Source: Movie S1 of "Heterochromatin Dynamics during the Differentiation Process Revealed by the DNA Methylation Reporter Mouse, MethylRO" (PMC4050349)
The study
The authors made a knock-in mouse, MethylRO, that expresses a red methylated-DNA probe (mCherry-MBD-NLS: mCherry fused to the methyl-CpG-binding domain of human MBD1 and a nuclear localization signal) from the ROSA26 locus. They use it to follow DNA methylation and heterochromatin in living cells.

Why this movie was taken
It is the basic long-term live recording of the reporter in a preimplantation embryo, starting at the one-cell zygote. Four panels: top left, transmitted light (differential interference contrast) with clock; top right, CAG-EGFP (EGFP driven by the CAG promoter), in grey; bottom left, MBD (mCherry-MBD-NLS), in grey; bottom right, merge with EGFP green and MBD red. Confocal microscope, 30x silicone oil-immersion objective; about one frame per hour. The clock runs from 00:00 to 003:19:34, apparently day:hour:minute (about 91.6 h). No scale bar.

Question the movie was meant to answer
Can the probe's signal be followed through preimplantation development, and when, where and in what pattern does it appear?

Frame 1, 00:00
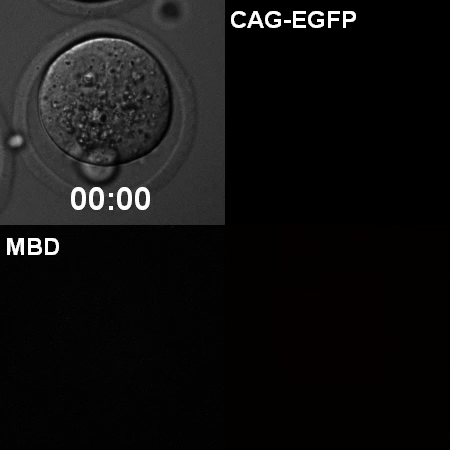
A single fertilized mouse egg sits inside its zona pellucida, still undivided, with polar body material from meiosis in the perivitelline space at one edge. Its granular cytoplasm holds the maternal mRNAs, proteins and organelles that normally drive the first cell cycle. Pronuclei can't be told apart with confidence at this focus, so I can't place the zygote precisely within that cycle.

In mouse embryos generally, transcription starts weakly in the late zygote and rises strongly at the two-cell stage, while cleavage divides the cytoplasm without growth, leading to compaction and a blastocyst. Methylation inherited from the gametes is meanwhile largely erased, although some persists, including at repeats.

The MBD probe should enter nuclei and concentrate where methylated CpGs are dense, typically pericentromeric satellite heterochromatin. Its signal therefore depends on both the amount of probe made and the methylated DNA available to bind. CAG-EGFP gives a separate readout of transgene expression.

Both reporters are undetectable now. The egg evidently carries no visible maternal store of either protein, probably because the transgenes came through sperm or were little expressed in the oocyte. The dark MBD channel thus indicates too little probe, and says nothing about whether the zygote's DNA is methylated.

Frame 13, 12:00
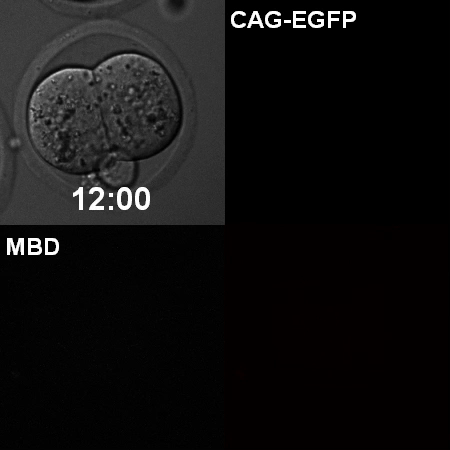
The zygote has completed its first cleavage: it is still one cell at 08:00 and two blastomeres of similar size by 09:00. That places the start of the recording 8 to 9 hours before division, so probably mid to late in the first cell cycle, which lasts most of a day in mouse. A smooth round body visible in the cytoplasm at 02:00 to 05:00, possibly a nucleolus precursor body, is lost by 06:00 to 07:00, and the granules then draw back from a central zone, probably because the nuclei have broken down and a spindle occupies the middle. An actomyosin ring presumably then split the cell, running on maternal supplies. The polar body material now lies at one end of the cleavage plane.

At 09:00 to 10:00 a cleft still parts the sisters, but by 12:00 they press together along a flatter interface. Their cortices probably relax after mitosis, letting adhesion widen the contact; this is far too early for compaction.

EGFP and the MBD probe remain undetectable. In mouse embryos the major wave of genome activation comes later in the two-cell stage, and new fluorescent protein must then be translated and mature. Silence here fits that delay and still says nothing about methylation.

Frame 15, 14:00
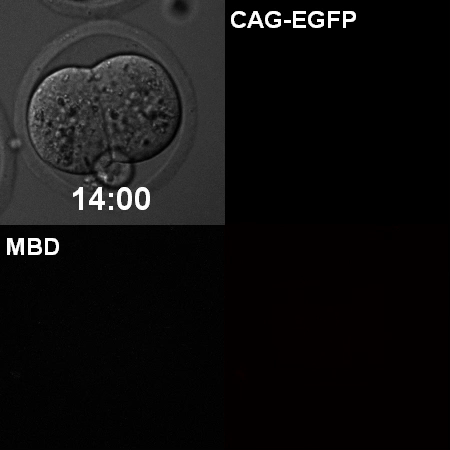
The embryo stays at two cells, 5 to 6 hours after cleavage, with both blastomeres intact and neither starting to divide. The sisters keep their broad contact, and the notch between them looks slightly shallower by 14:00. That fits continued settling of the interface, though a small tilt could look the same. Cytoplasmic granules change position from hour to hour, so the cytoplasm is probably being stirred by cytoskeletal transport, although focus drift may contribute.

In mouse, two-cell blastomeres typically pass through a brief G1, replicate their DNA over several hours, then spend a long G2 before dividing again. By timing these cells are probably in or near S phase, but nothing here marks replication.

EGFP and the MBD probe both remain undetectable. Since EGFP needs no methylated DNA to be seen, its absence alongside the probe still favours too little reporter protein over lack of binding sites. Transcription of the transgenes could already have begun without enough protein to see.

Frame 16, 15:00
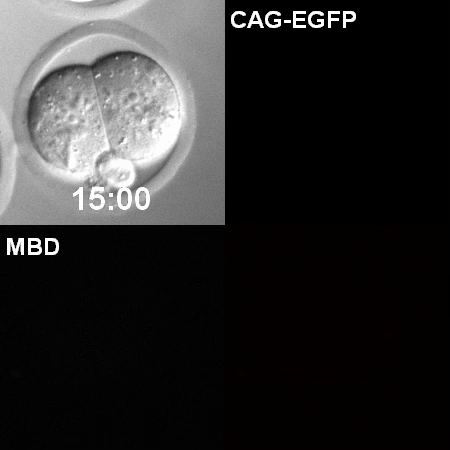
The embryo remains in interphase at the two-cell stage, 6 to 7 hours after cleavage, with no new division. The transmitted-light contrast was evidently reset between these frames, so the brighter, smoother-looking cytoplasm shouldn't be read as a change in the cells.

The clearer view does show the sisters' membranes meeting along one nearly straight line, from the outer notch to the polar body material. A flat interface suggests the two blastomeres have similar internal pressure and cortical tension, as expected for sisters of similar size. I can't say the contact grew this hour.

Each blastomere also has a small, smooth round body near its middle. These could be nucleolus precursor bodies, which are prominent in early mouse nuclei, but no nuclear envelope is clear around them, so vesicles remain possible.

EGFP and the MBD probe are still undetectable, so neither reporter has yet accumulated to visible levels.

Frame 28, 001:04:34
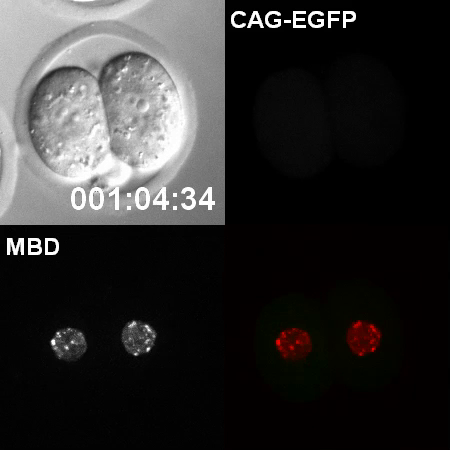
The two-cell embryo has now made enough MBD probe to light both nuclei: a trace at 17:00, then unmistakable at 19:34, the next image after a gap of about 2.5 hours (roughly 10.5 to 11.5 hours after cleavage), and steadily brighter afterwards. Both sisters switch on together, fitting new synthesis after major genome activation. EGFP is barely detectable at 19:34 and becomes a faint haze throughout both cells from 20:34; the probe probably shows sooner partly because import and binding concentrate it in small nuclei.

The first weak signal is nearly even apart from an isolated spot at one nuclear rim; then bright foci stand out, many near the rim, and their contrast over the nucleoplasm climbs. These are probably methylated pericentromeric satellites, which in mouse embryos start compacting into chromocenters at this stage (PMC3517311). Accumulating probe would also sharpen foci, so the brightening doesn't show rising methylation. The nuclei enlarge by about half in area from 19:34, as interphase nuclei do.

The smooth bodies I hesitated over fall within the probe-marked nuclei, supporting nucleolus precursor bodies. After 001:00:34 the blastomeres become more oval and their notch deepens, perhaps as cortical tension rises, though tilt could contribute. Both nuclei remain compact and round, so neither cell has entered visible mitosis.

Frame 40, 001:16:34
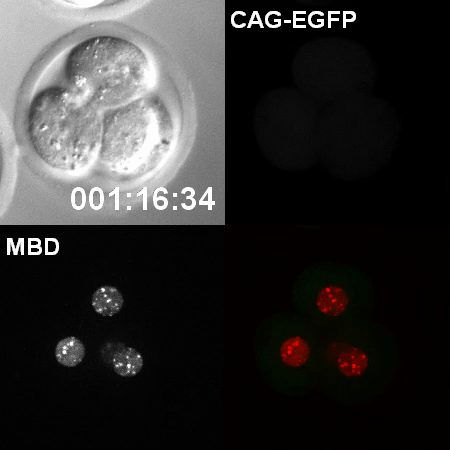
Both blastomeres entered their second mitotic division about 20 hours after the first, and the embryo now has four cells. By 001:05:34 both envelopes had broken down: the compact nuclei were replaced by faint, speckled chromosome arrays and a weak MBD haze in the cytoplasm. The drop in signal therefore reports probe dispersal, not loss of methylation. The remaining specks suggest some probe stays on methylated satellite DNA.

The sisters exited about three hours apart. One, condensed for at least two hours, had divided by 001:08:34; the other still held a rosette of chromosomes at 001:10:34 and divided by 001:11:34, so its mitosis lasted at least five hours. In another embryo with this reporter, imaged every 5 minutes, the same division takes about one hour. Slow alignment that kept the spindle checkpoint active could explain the delay, but the rosette alone doesn't prove it, and light stress is possible.

One late daughter nucleus forms with a small MBD-positive bulge, visible through at least 001:14:34, perhaps a lagging chromosome. Daughter nuclei quickly re-imported probe and show fewer, rounder foci, many away from the rim, probably clustering chromocenters. The blastomeres shifted into a roughly tetrahedral packing, which increases mutual contact; the fourth nucleus looks dim because it lies out of focus. EGFP remains a faint haze.

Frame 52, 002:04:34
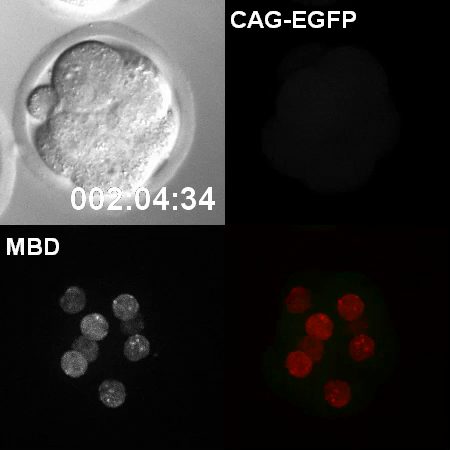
The embryo has completed its third cleavage in two waves and now has eight cells. The two daughters of the faster sister, whose nuclei can be followed, divided by 001:20:34; the slower sister's two divided between 002:01:34 and 002:02:34. The lag thus widened from about three to about six hours, because the slow pair's cycle took about 15 hours against 12. The delay was not corrected.

MBD foci began fading before division: in the fast pair their contrast over the nucleoplasm fell sharply at 001:17:34 to 001:18:34 in intact, still enlarging nuclei, and by 002:04:34 it is well below the four-cell level in most nuclei. Another embryo with this reporter shows the same late four-cell fading. Mitotic exit therefore can't be the main cause. Replication without prompt copying of methylation could reduce binding, but chromatin reorganization would look the same.

All eight nuclei retain probe; the polar body shows no clear signal. A small MBD-positive bump reappears beside a slow-pair nucleus around 001:20:34 to 001:21:34, and after that pair divides a speck lies outside its daughters' nuclei. It is probably a micronucleus, perhaps from the chromatin that bulged earlier.

By 002:04:34 several blastomere borders are hard to trace and the outline is smoother, though still lobed. E-cadherin adhesion and cortical tension may be starting compaction. EGFP stays flat until about 002:02:34, then begins to rise.

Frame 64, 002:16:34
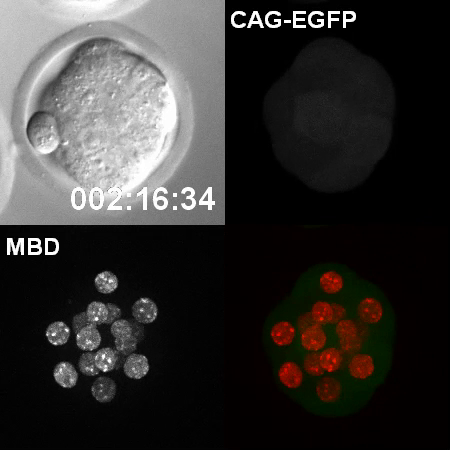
The embryo has completed its fourth cleavage, with about 16 MBD-positive nuclei now countable, though several overlap. Divisions were spread over roughly 8 hours: at 002:08:34 one blastomere had already divided while two held speckled chromosome arrays in a hazy cytoplasm, others were in mitosis at 002:11:34 and 002:12:34, and one still had a compact chromosome plate at 002:14:34. The cells thus keep drifting out of step.

Compaction advances through these divisions. The outline was fairly smooth at 002:06:34, became lobed as cells divided, then smoothed again by 002:16:34 with few visible borders. Mitotic rounding probably weakens contacts temporarily. Nuclei lie both centrally and peripherally, but this overlapping view can't show which cells are truly inside.

Daughter nuclei are smaller, as expected without growth, and most now carry a few bright, round foci. Contrast recovers only partly: it stays below the early four-cell level, though above the late eight-cell low. A fade followed by recovery argues against simple progressive loss of methylation; cell-cycle stage and chromocenter clustering probably contribute, as could more probe.

EGFP more than doubles over these 12 hours after its long flat spell, so the transgene's product is now accumulating faster than it is lost, still evenly enough that no cell stands out strongly.

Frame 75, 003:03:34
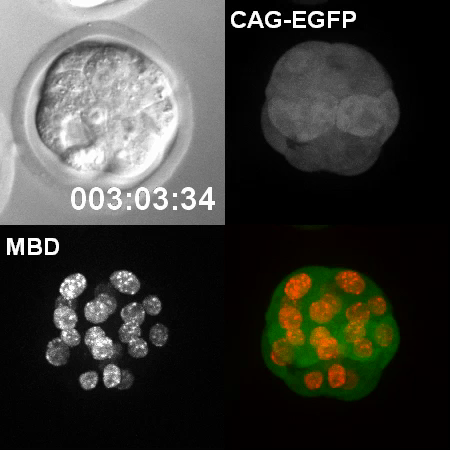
The embryo has begun its fifth cleavage, moving beyond 16 cells; about 20 nuclei are now distinguishable, a minimum because they overlap. From 002:16:34 to 002:21:34 the nuclei mostly enlarged, as expected for interphase cells replicating DNA. The first ragged chromosome array appears at 002:22:34, with small, bright nuclei, probably new daughters, an hour later; two more arrays at 003:01:34 gave way to compact nuclei by 003:03:34.

Several peripheral nuclei have become oval, perhaps because outer cells are spreading into an epithelium; in mouse, such cells begin trophectoderm specification around now. Smooth spaces in transmitted light and an EGFP-poor gap between cells could be early blastocoel fluid, but no unified cavity is visible. The polar body moved along the embryo, so the embryo probably turned within the zona.

EGFP roughly triples over these 11 hours, at a steady pace of about one doubling every 8 hours on the displayed scale, so it looks fastest late without any sudden switch. It rises unevenly between cells. Accumulating transgene product fits, with variable expression or overlapping cells producing the differences. MBD foci remain prominent in many nuclei, so methylated heterochromatin probably still binds probe as cells divide.

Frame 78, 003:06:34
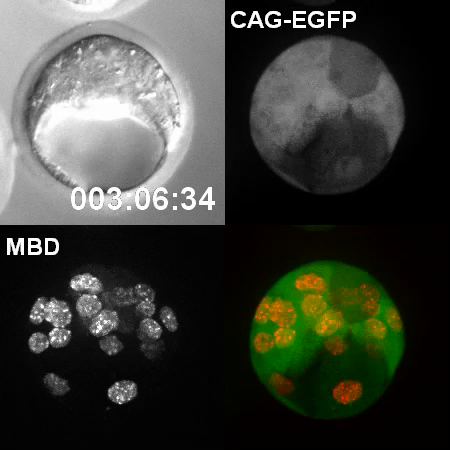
The embryo has become a blastocyst: a single blastocoel opens by 003:04:34 and fills about half the interior by 003:06:34. It grows out of the region where I suspected fluid, which supports that reading. In mouse embryos, outer-cell Na⁺/K⁺-ATPase drives ion and water transport inward while tight junctions seal the epithelium, and small pockets of fluid merge into one cavity. Pressure probably smooths the lobed outline and expands the embryo by roughly 15% in diameter, closing most of the perivitelline space with little visible stretching of the zona.

MBD-positive nuclei now crowd opposite the cavity, presumably inner cell mass plus polar trophectoderm, while a few lie around it in probable mural trophectoderm. The probe marks both groups and cannot assign fate.

Division continues: two compact chromosome plates at 003:05:34 are gone an hour later. EGFP keeps rising but is sharply lower in one patch away from the cavity, suggesting cell-to-cell expression differences; the dark cavity region is mainly EGFP-free fluid.

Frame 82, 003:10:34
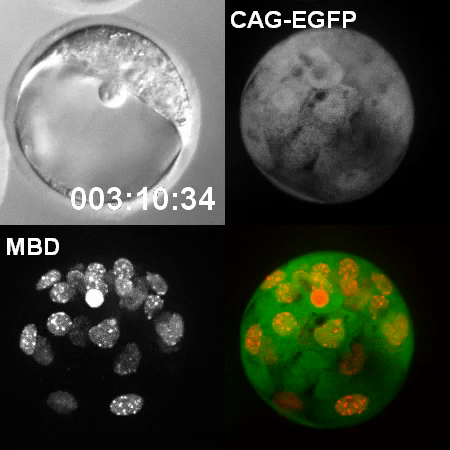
The blastocyst keeps expanding: the blastocoel now takes up roughly two-thirds of its interior, and diameter rises about 12% (around 40% in volume if spherical). Fluid pressure probably drives this, squeezing the cell mass into a crescent and now stretching the zona, which looks wider and thinner. Broad, flattened EGFP-positive cells are visible over the cavity, probably mural trophectoderm.

One cell apparently begins to die. Its MBD signal becomes clumped inside a rounded EGFP-bright cell at 003:07:34, then a smooth, intensely bright sphere through 003:10:34. Persisting longer than a mitotic plate and lacking chromosome texture, it is probably a pyknotic nucleus. Apoptosis is common in mouse blastocysts; imaging stress could contribute. Condensation explains the brightness without new methylation.

Neighbours still divide: two compact masses at 003:07:34 look like separating sisters, and the EGFP-low patch proves to be probably one cell, rounding with a chromosome rosette at 003:08:34, then a plate at 003:09:34, gone by 003:10:34. The patch fades meanwhile, perhaps as its daughters rearrange among brighter cells.

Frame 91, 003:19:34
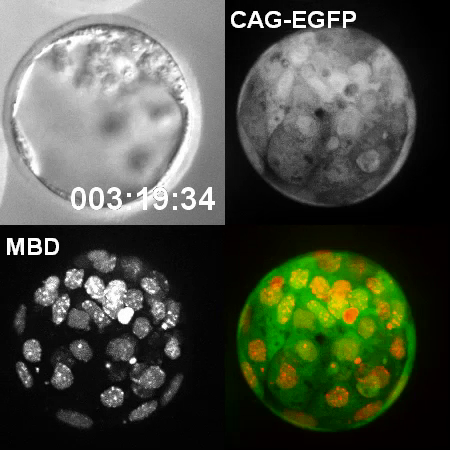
The blastocyst is now mainly adding cells: clearly distinguishable nuclei rise from about 20 to over 30, while diameter peaks about 6% larger by 003:12:34 to 003:15:34, then slips back slightly. Several cells are in mitosis at 003:15:34, their probe dispersed around ragged chromosome arrays. One large, smooth-looking nucleus over the cavity becomes a plate in a hazy, elongated cell at 003:17:34. At 003:18:34 two compact, intensely bright masses, probably this cell's separating daughters, lie with a thin MBD-positive thread and specks between them. This looks like an anaphase bridge with lagging chromatin: by 003:19:34 both daughters have rounded nuclei, but two specks remain between them. Proliferation thus includes probable mural trophectoderm, whose flattened nuclei line the rim, and is not always clean. The zona still encloses the embryo.

The pyknotic nucleus persists beside the inner cell mass, supporting cell death, and becomes less regular. Apoptosis occurs commonly in the preimplantation embryo (PMC8085119). Other new MBD-bright specks, some beside small rounded EGFP-positive bodies, are probably apoptotic fragments.

Both nuclear groups retain foci. Nuclei crowded in the inner mass look brighter, as does their EGFP. In mouse blastocysts this lineage gains methylation relative to trophectoderm, but overlap, compact nuclei and probe amount could explain the contrast, so the movie doesn't show remethylation.

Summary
A fertilized mouse egg builds a blastocyst by dividing its cytoplasm, activating its genome, and then sealing an outer epithelium around fluid. The zygote cleaves between 08:00 and 09:00, with both reporters undetectable. The two-cell embryo then makes visible MBD probe (a trace at 17:00, clear by 19:34), which import and binding concentrate in nuclei, soon as foci. Each mitosis disperses most of the probe, and daughter nuclei recover it. Four cells are present by 001:11:34, eight by 002:02:34 and about 16 by 002:16:34, with divisions increasingly out of step and the outline smoothing as the embryo compacts. EGFP stays a faint, flat haze until about 002:02:34, then climbs steadily, soon doubling about every 8 hours into cavitation. A blastocoel opens by 003:04:34, presumably through ion-driven water transport, and expands to about two-thirds of the interior by 003:10:34, stretching the zona. By 003:19:34 over 30 nuclei are distinguishable, clustered in the probable inner cell mass and flattened in probable mural trophectoderm, while a few cells apparently die.

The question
The movie answers clearly that the probe can be followed: nuclei stay marked from the two-cell stage to the blastocyst, through repeated mitoses. It first appears in both blastomere nuclei, as a trace at 17:00 and clearly by 19:34. Its pattern goes from nearly even to foci often near the rim by 001:04:34, then fewer rounder foci at four cells. These fade late in the four-cell stage, from about 001:17:34 and before division, stay weak through most of the eight-cell stage, and partly recover by 002:16:34. The same late four-cell fading occurs in another embryo with this reporter. At 003:19:34 both inner and outer nuclei carry foci. For methylation itself the answer is partial: onset probably reflects probe synthesis, and accumulation, cell cycle and nuclear overlap also affect brightness, so neither the early darkness, the fading nor the later brightening measures it.

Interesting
1. The two sister blastomeres divide about three hours apart, and their daughters about six hours apart. The slower sister spends at least five hours in mitosis, against about one hour in another embryo with this reporter. Nuclei can be followed through both rounds, so I am fairly confident the delay runs in one lineage. Slow chromosome alignment or light stress could cause it; a spindle marker, unimaged controls and more embryos would test this.

2. Chromosome segregation may be imperfect. A late daughter nucleus bulges at 001:11:34, a probable micronucleus lies outside the slow lineage's nuclei from 002:02:34, and a dividing cell over the cavity shows a probable chromatin bridge at 003:18:34. In mouse embryos, segregation errors that form micronuclei lower the chance of reaching blastocyst without necessarily preventing it (PMC6972754). Separately, a smooth, intensely MBD-bright nucleus persists from 003:08:34 to the end while neighbours divide, probably by apoptosis; nothing links it to the earlier errors. A DNA marker, caspase reporter and single-cell sequencing would help.

3. EGFP differs between cells, with one probable cell distinctly low around 003:06:34–003:09:34. Variable transgene expression or silencing could explain it, but cell thickness and overlap could too; confidence is moderate. Optical sectioning, a second ubiquitous reporter and transcript imaging would separate these.

